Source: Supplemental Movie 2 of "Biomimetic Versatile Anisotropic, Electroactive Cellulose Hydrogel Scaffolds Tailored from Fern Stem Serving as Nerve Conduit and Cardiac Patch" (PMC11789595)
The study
The authors process the stem of the fern Dicranopteris linearis into cellulose-based hydrogel scaffolds, and test them as nerve conduits and as heart patches in cell culture and in rats.

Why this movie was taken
It is part of the culture tests of the heart-patch material. Primary cardiomyocytes from 2-day-old Sprague-Dawley rats were grown for 7 days on scaffolds, loaded with the calcium indicator Fluo-4 AM (green, brighter when calcium rises) and filmed with a fluorescence microscope. The scaffold is printed at lower right: SD is the untreated fern stem (not the rat strain); SDCHP is the flattened, delignified stem with an added polyacrylic acid/GelMA hydrogel. The first frame is labelled SD and the last SDCHP, so clips seem to run one after another; the text suggests that a clip on SDC (delignified stem without hydrogel) comes between, but this is not confirmed. A change of label is a change of sample, not an event. No clock or scale bar is visible in the two frames seen; frame interval and playback speed are not stated.

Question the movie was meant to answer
What do calcium signals in the cardiomyocytes look like over time on each scaffold, and do they differ between scaffolds?

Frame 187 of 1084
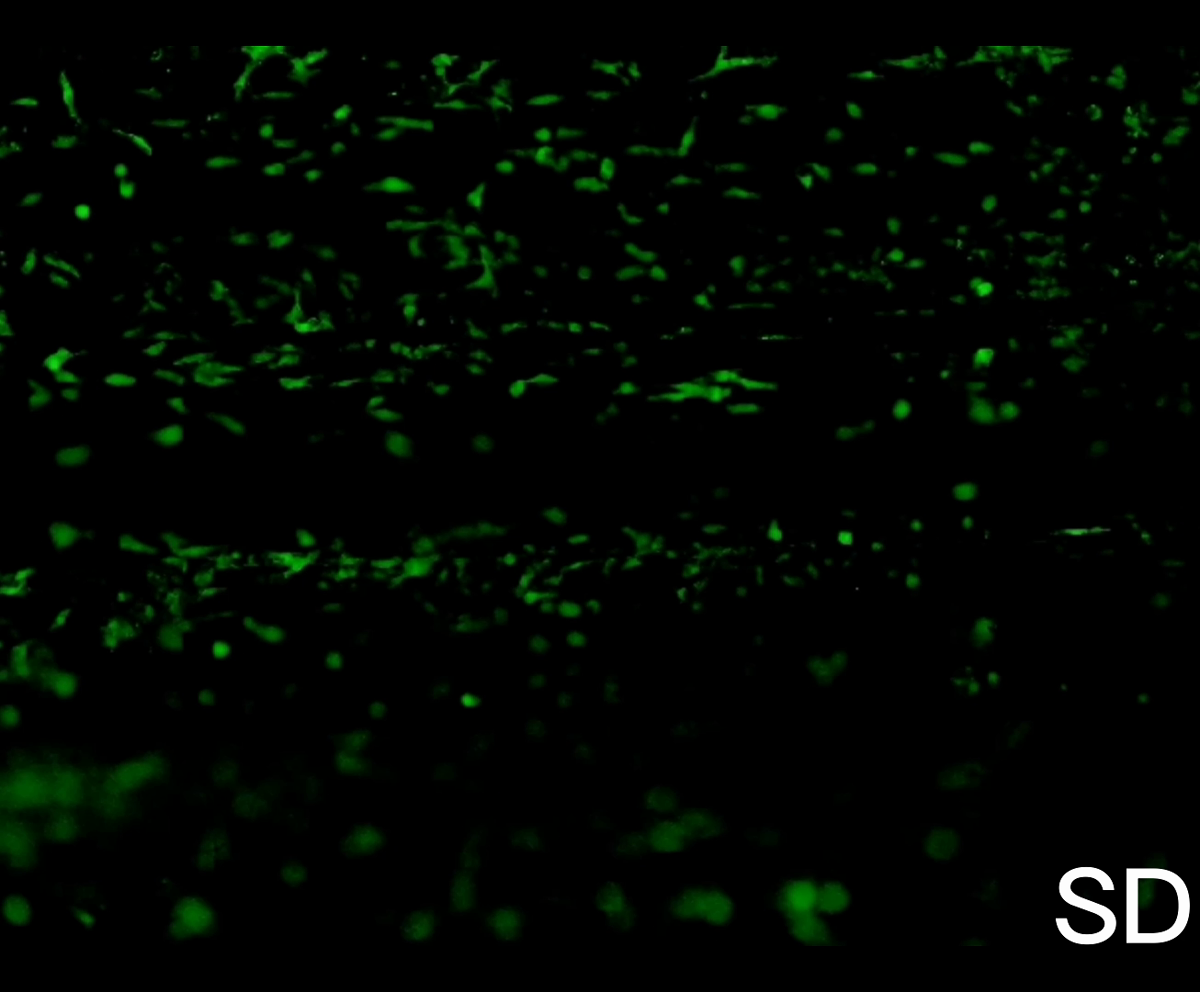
Neonatal rat cardiomyocytes, a week after seeding on untreated fern stem, are being tested for whether they still cycle calcium and do so together. In such cells, known from other work, each action potential opens L-type channels; the entering calcium, with ryanodine-receptor release from a still immature sarcoplasmic reticulum, drives contraction, then SERCA and sodium-calcium exchange clear it. Gap junctions pass excitation between touching cells, so a well-coupled layer should brighten almost in unison, while isolated cells would flash independently or stay quiet.

Here the cells form no continuous sheet. Many are spindle-shaped and lie end to end in rows along one shared axis, probably guided by the stem's lengthwise ridges and fibres, while others are rounded, suggesting poor spreading or weak attachment. Dark, cell-poor gaps separate the rows and would hinder conduction across them. The blurred cells probably sit on a different level of the uneven stem.

Fluo-4 is retained after esterases cleave it, so the lit cells are probably mostly living, but some may be fibroblasts, which also load the dye. Brightness varies moderately between cells, yet one frame cannot separate calcium from dye loading, cell thickness or focus, nor show whether any cell is resting or mid-transient. Repeated rises and falls in later frames would show activity.

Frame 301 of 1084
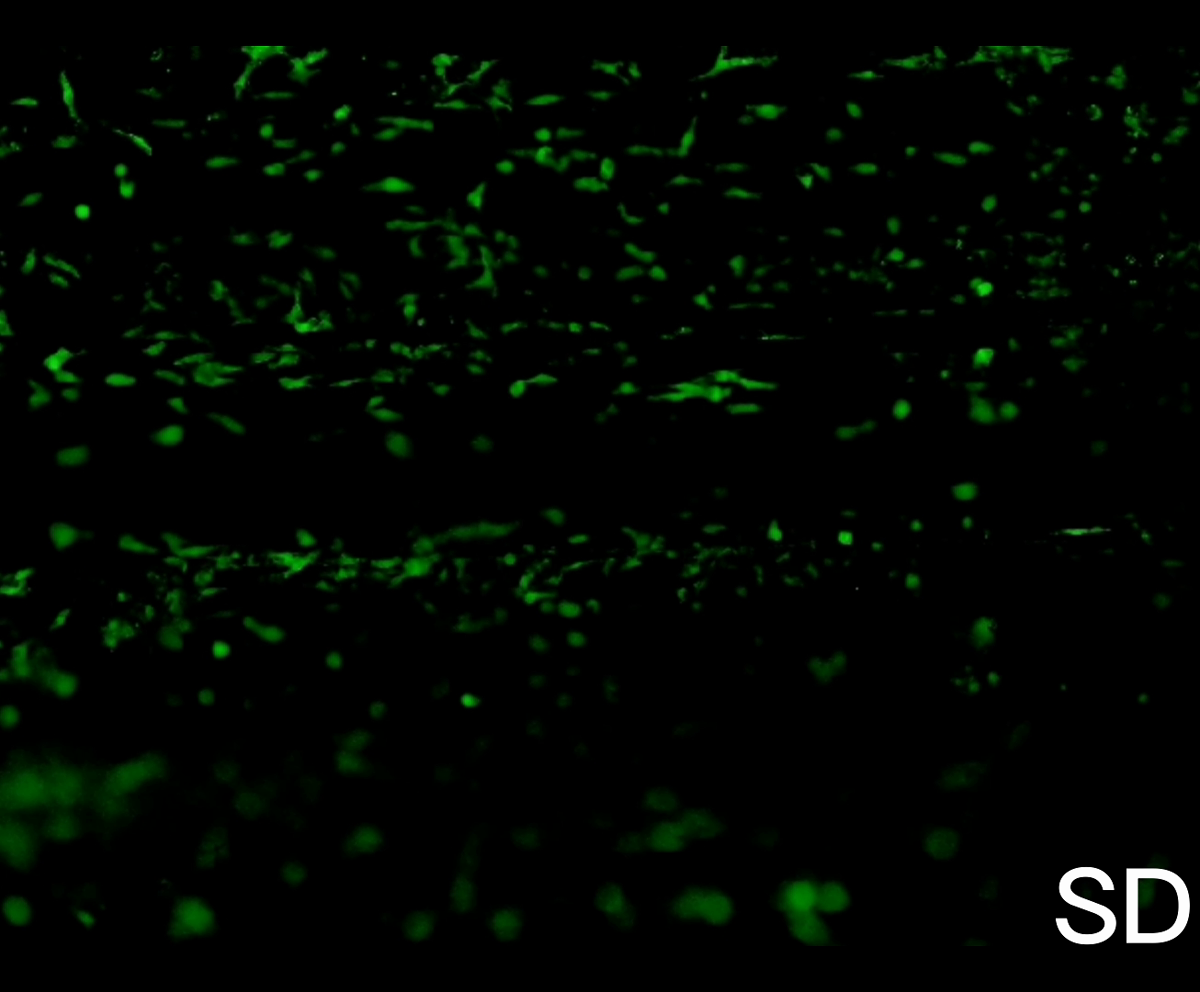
The untreated stem holds several small, independent calcium sources: most cells keep nearly the same Fluo-4 brightness, while separate cells and groups fire at their own times. One elongated, slightly out-of-focus cell (or closely joined pair) at the upper edge of the lower row brightens along its length at about 213, 252, 278 and 300, dimming in between, while the cells beside it do not change. Repeated rises in place fit a spontaneously active cell that does not pass its excitation on through gap junctions. A fibroblast calcium oscillation is also possible.

Near 240 about 20 blurred cells below the lower row brighten together, then fade over some 50 frames, so the cells on that level are probably coupled to one another, although nearly coincident firing is possible. A few cells at the sparse end of the lower row also rise near 240, and again near 290. Cells at the sparser end of the upper band fade over the first 20 to 30 frames, probably the tail of an earlier shared transient. No wave crosses the field or the cell-poor gap.

The cells keep their shape and position, so there is no visible sign of beating. Weak coupling, immaturity or poor health could explain the many steady cells, although brief transients could have been missed.

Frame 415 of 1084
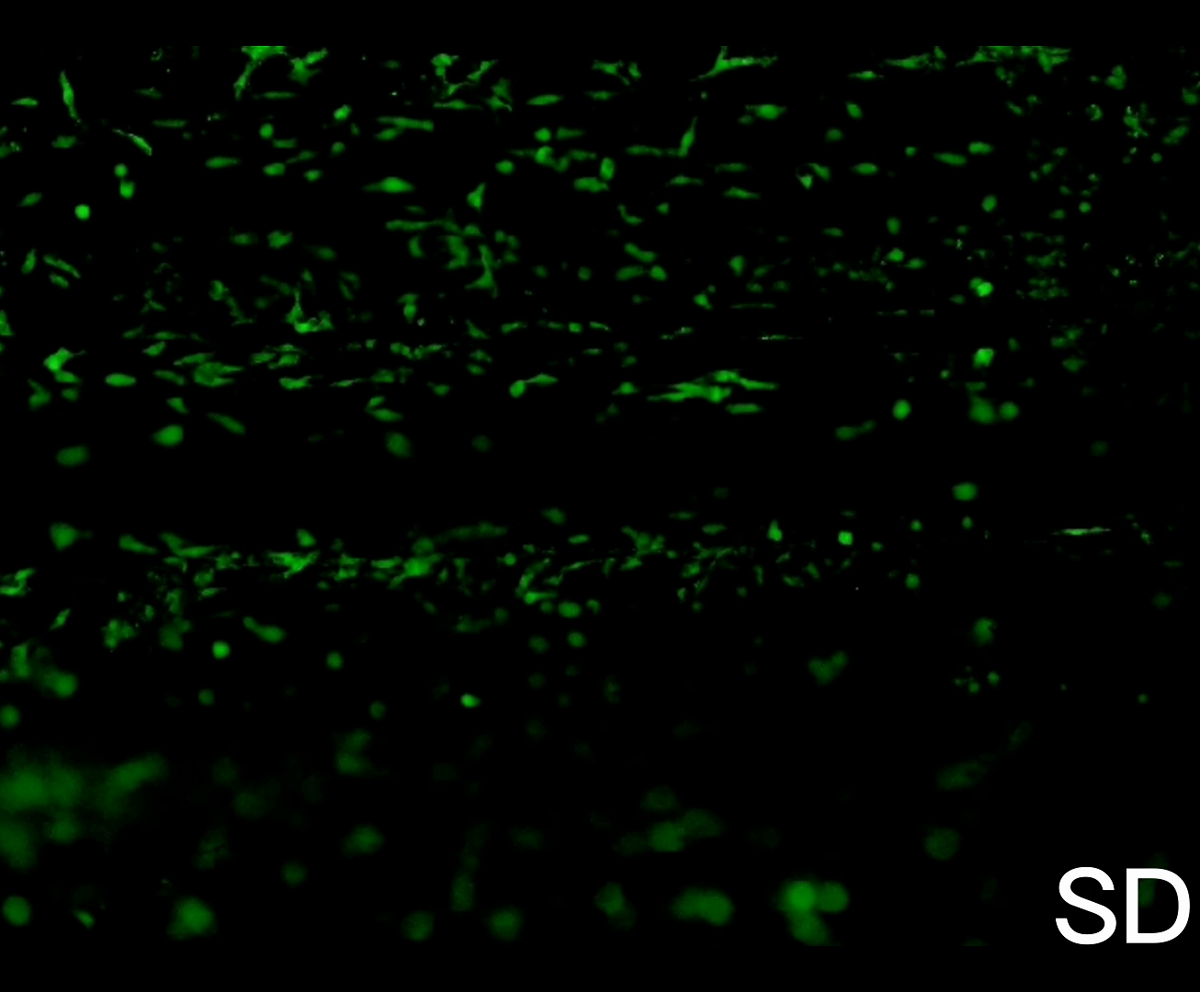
Calcium on the untreated stem keeps cycling in separate places, each with its own timing. The elongated cell in the lower row clears its calcium just after 303, then fires again near 327, weakly near 365, and near 385 and 402. Each rise reverses in place, which argues against uneven dye loading or cell thickness, and the repeats show a cell that is regularly active but does not recruit its touching neighbours. SERCA and sodium-calcium exchange probably do the clearing, but without a time scale I cannot separate cardiomyocyte transients from slower fibroblast signals.

The sparser end of the upper band fires as a group: some 30 cells there brighten together near 305 and again near 363, with a partial repeat near 385. This fits an action potential or calcium wave shared through gap junctions in a local island. Many cells in one half of the lower row rise together near 343 and stay modestly raised to the end, a slower signal than the brief transients elsewhere. A few cells below the row brighten near 401.

Steady cells lie among these groups, which rules out a lamp change. Coupling is therefore present but confined to islands, with no shared rhythm, and no active cell visibly shortens.

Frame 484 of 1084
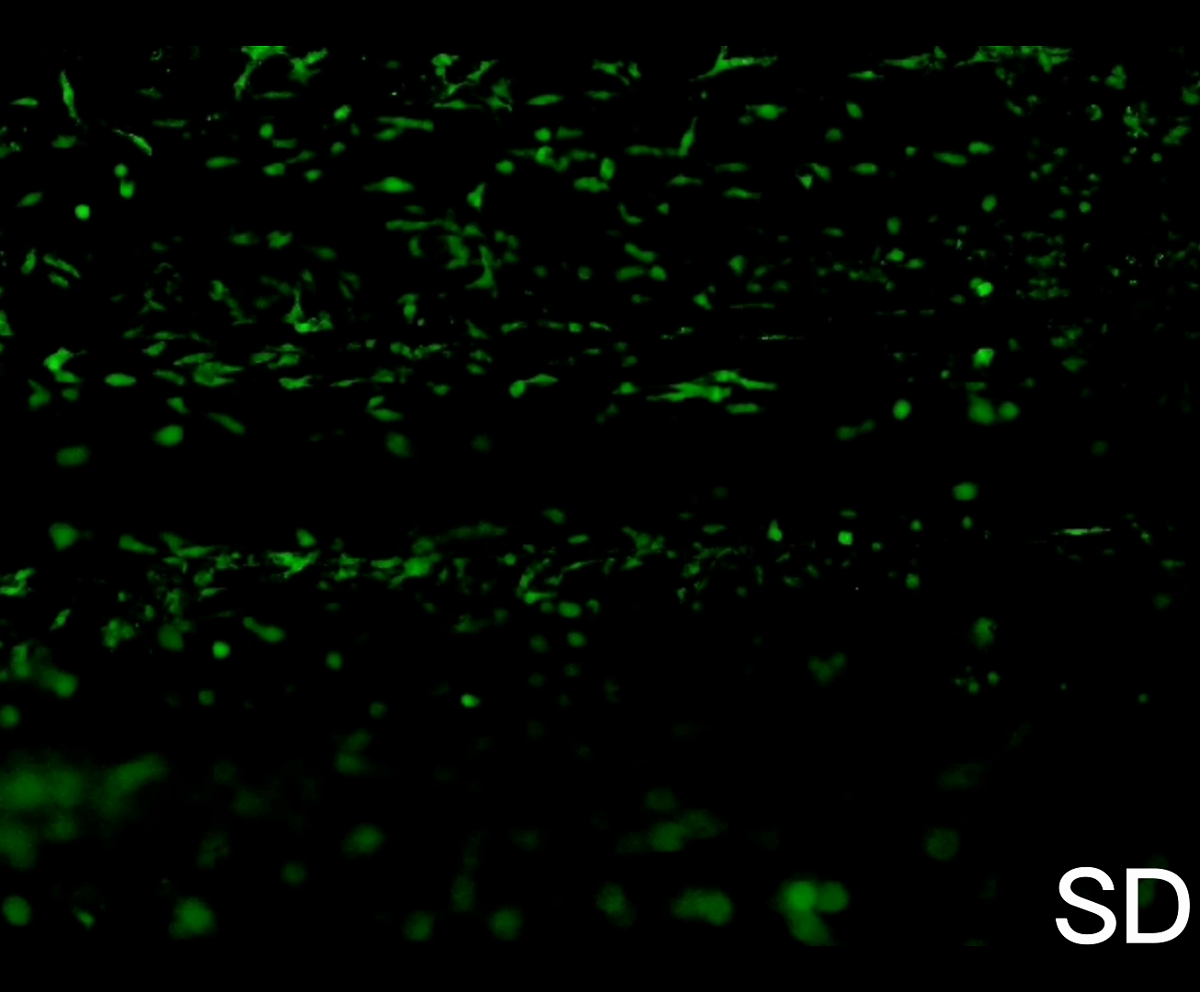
The cells at the sparser end of the upper band fire another shared calcium transient, their largest so far. About 40 cells brighten near 447 to 449 and are mostly back down within some 20 frames. Most peak together at 449, while several on the edges of the group, including those nearest the denser part of the band, peak at 453. This core-to-edge order fits an action potential or calcium wave spreading through gap junctions, though nearly coincident firing is possible. Bright, rounded cells beside them hold steady, which argues against a lamp flicker. The spacing from the earlier group transients, about 60 and then 85 frames, is uneven, so the local pacemaker is probably irregular.

Other sources keep their own timing. The elongated cell in the lower row fires again near 453, and near 471 several cells at the crowded end of that row brighten together, as do a few at its sparse end. The lower-row cells raised since about 343 fall back by about 465. Some blurred cells below also dim, through a fall in calcium, bleaching or dye loss.

The group signal does not visibly drive the row across the cell-poor gap. No cell visibly contracts, and there is still no culture-wide rhythm.

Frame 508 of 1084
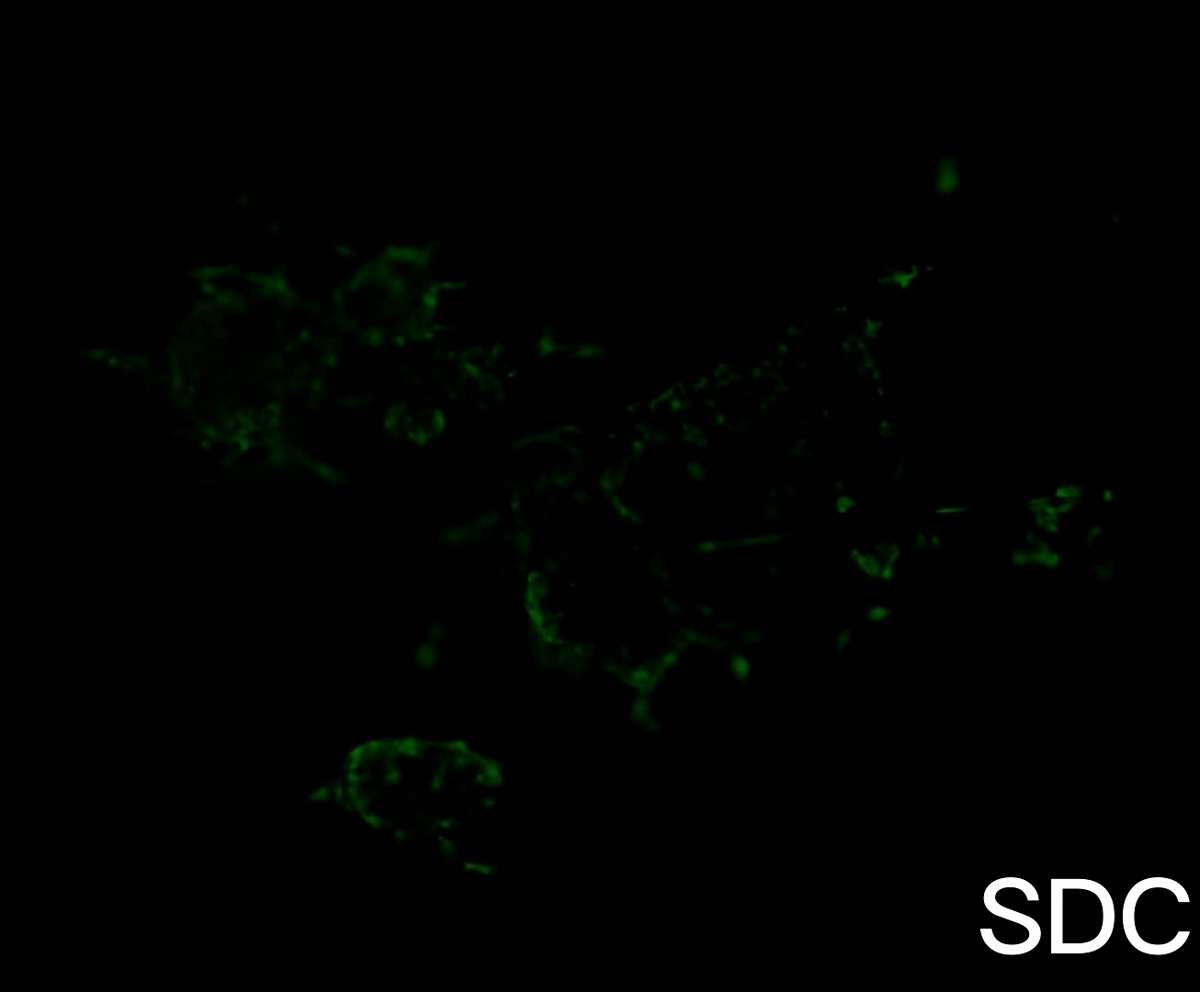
The sample is now SDC, the delignified stem, and its cardiomyocytes start at a low Fluo-4 level before one small island shows a calcium rise. Cells in the isolated group beside the large central aggregate are faint for most of the clip so far, then brighten together near 507. Some cells along the facing side and lower edge of that aggregate also brighten more modestly. The upper aggregate and the lowest clump as a whole change little, arguing against a simple lamp change, although a few cells in the lowest clump brighten or dim on their own. The island's rise is probably the upstroke of a transient shared through local coupling. Near-coincident firing is possible, and neither a direction of spread nor a decline is visible yet.

The cells sit in separate clumps, several outlined by a brighter rim, rather than in the parallel rows seen on SD. Delignification may have altered the guiding ridges or adhesion, so that cells hold to each other more than to the scaffold; uneven seeding could look similar. The dimmer signal does not prove lower resting calcium, since cell number, dye loading and exposure may differ. No cell visibly contracts.

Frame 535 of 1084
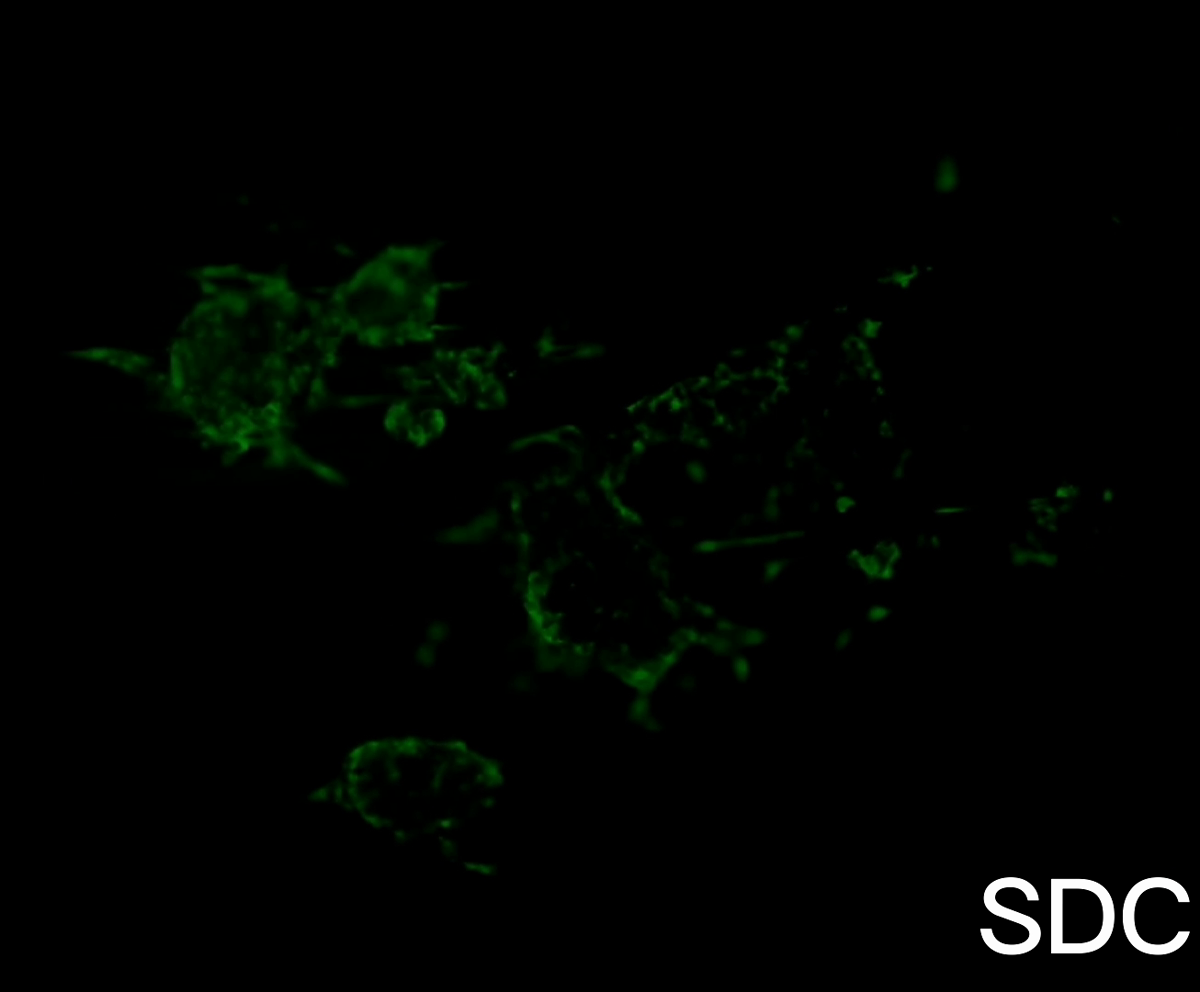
Separate clumps on SDC are now going through calcium transients one after another. The isolated island that had just brightened is clearing, though it is not yet back at rest. The central aggregate rises almost as a whole near 519, stays high briefly, then falls. As it declines, the upper aggregate across the gap, quiet until then, begins to rise near 531 and by 535 is bright through its body and spindle-shaped extensions. Its decline is not yet visible.

Near-unison within each of these clumps suggests good local gap-junction coupling, probably with action potentials triggering sarcoplasmic reticulum release. The order, from island to central to upper aggregate, could mean excitation crossing thin or unlit cell bridges with a delay. Clumps with their own pacemaking cells would look the same in a single pass; a repeated order with steady delays would favour conduction.

The lowest clump shows no shared rise, which rules out a lamp change. Single cells within it brighten and dim at different times, so its cells appear active but uncoupled from one another and from the other clumps. Whole clumps fire together here, which most SD cells did not, but the culture is not synchronous, and no contraction is clear.

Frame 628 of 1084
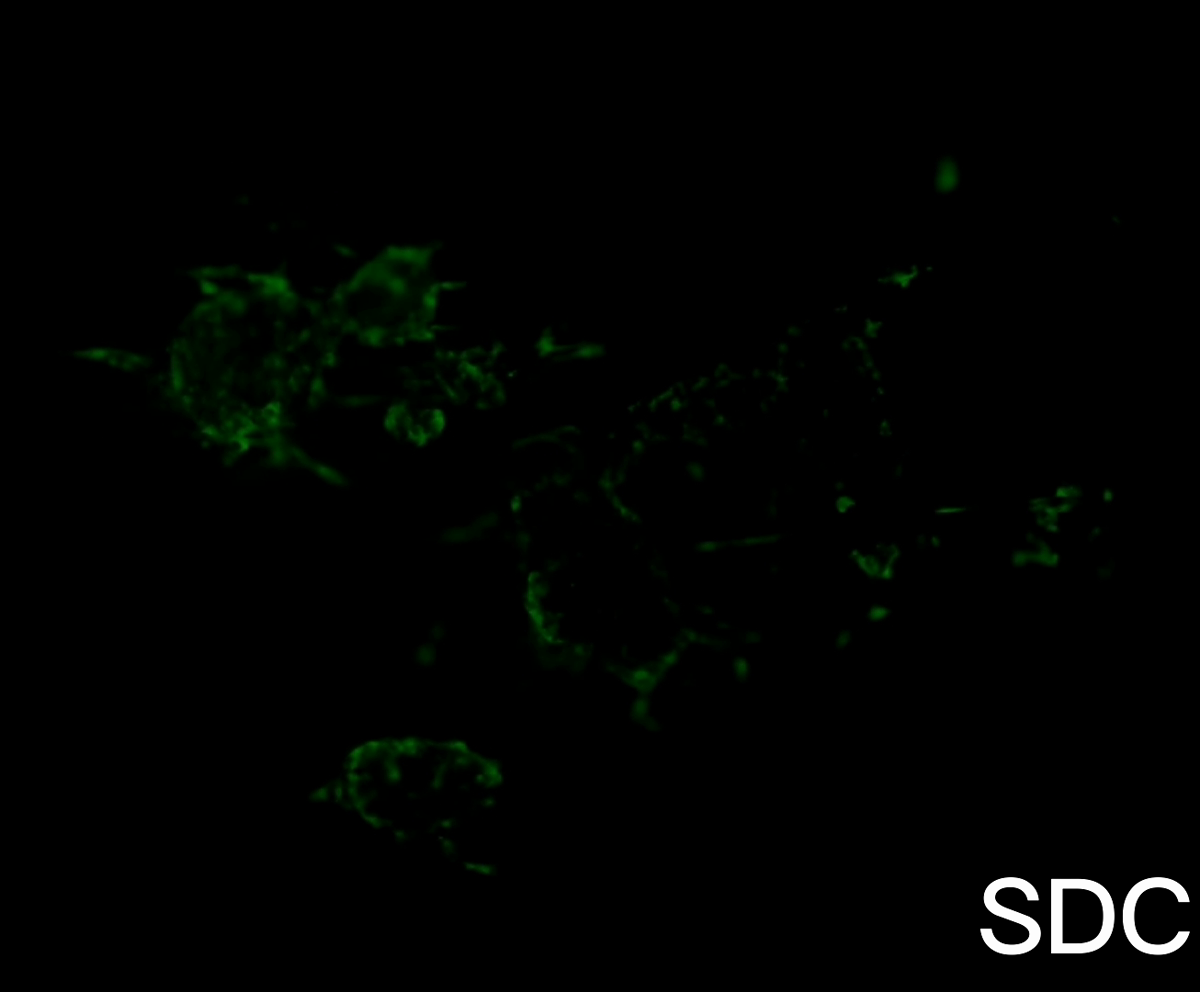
Most of the SDC culture returns to low calcium, the upper aggregate stays raised, and the isolated island starts a second transient. The central aggregate loses most of its remaining Fluo-4 signal by about 547; patches of its rim brighten again briefly just before, so its cells do not all clear in step. The upper aggregate drops part of the way within about 10 frames, then stays near twice its starting level through its body and extensions, falling only slowly. About half of its rise is still there at the end. Calcium clearance may be poor in these cells, or they may be damaged or held depolarised; slow dye changes are less likely after so sudden a rise. SERCA and sodium-calcium exchange probably clear the central aggregate.

After a long quiet phase the island brightens again near 627, roughly 120 frames after its first rise, with a few cells on the central aggregate's edge. The island leading twice suggests that it contains pacemaking cells, and fits conduction to the central aggregate, but two cycles cannot exclude separate pacemakers. The full aggregates have yet to follow.

Single cells in the lowest clump keep brightening and dimming at their own times, with no shared rise. No contraction is clear.

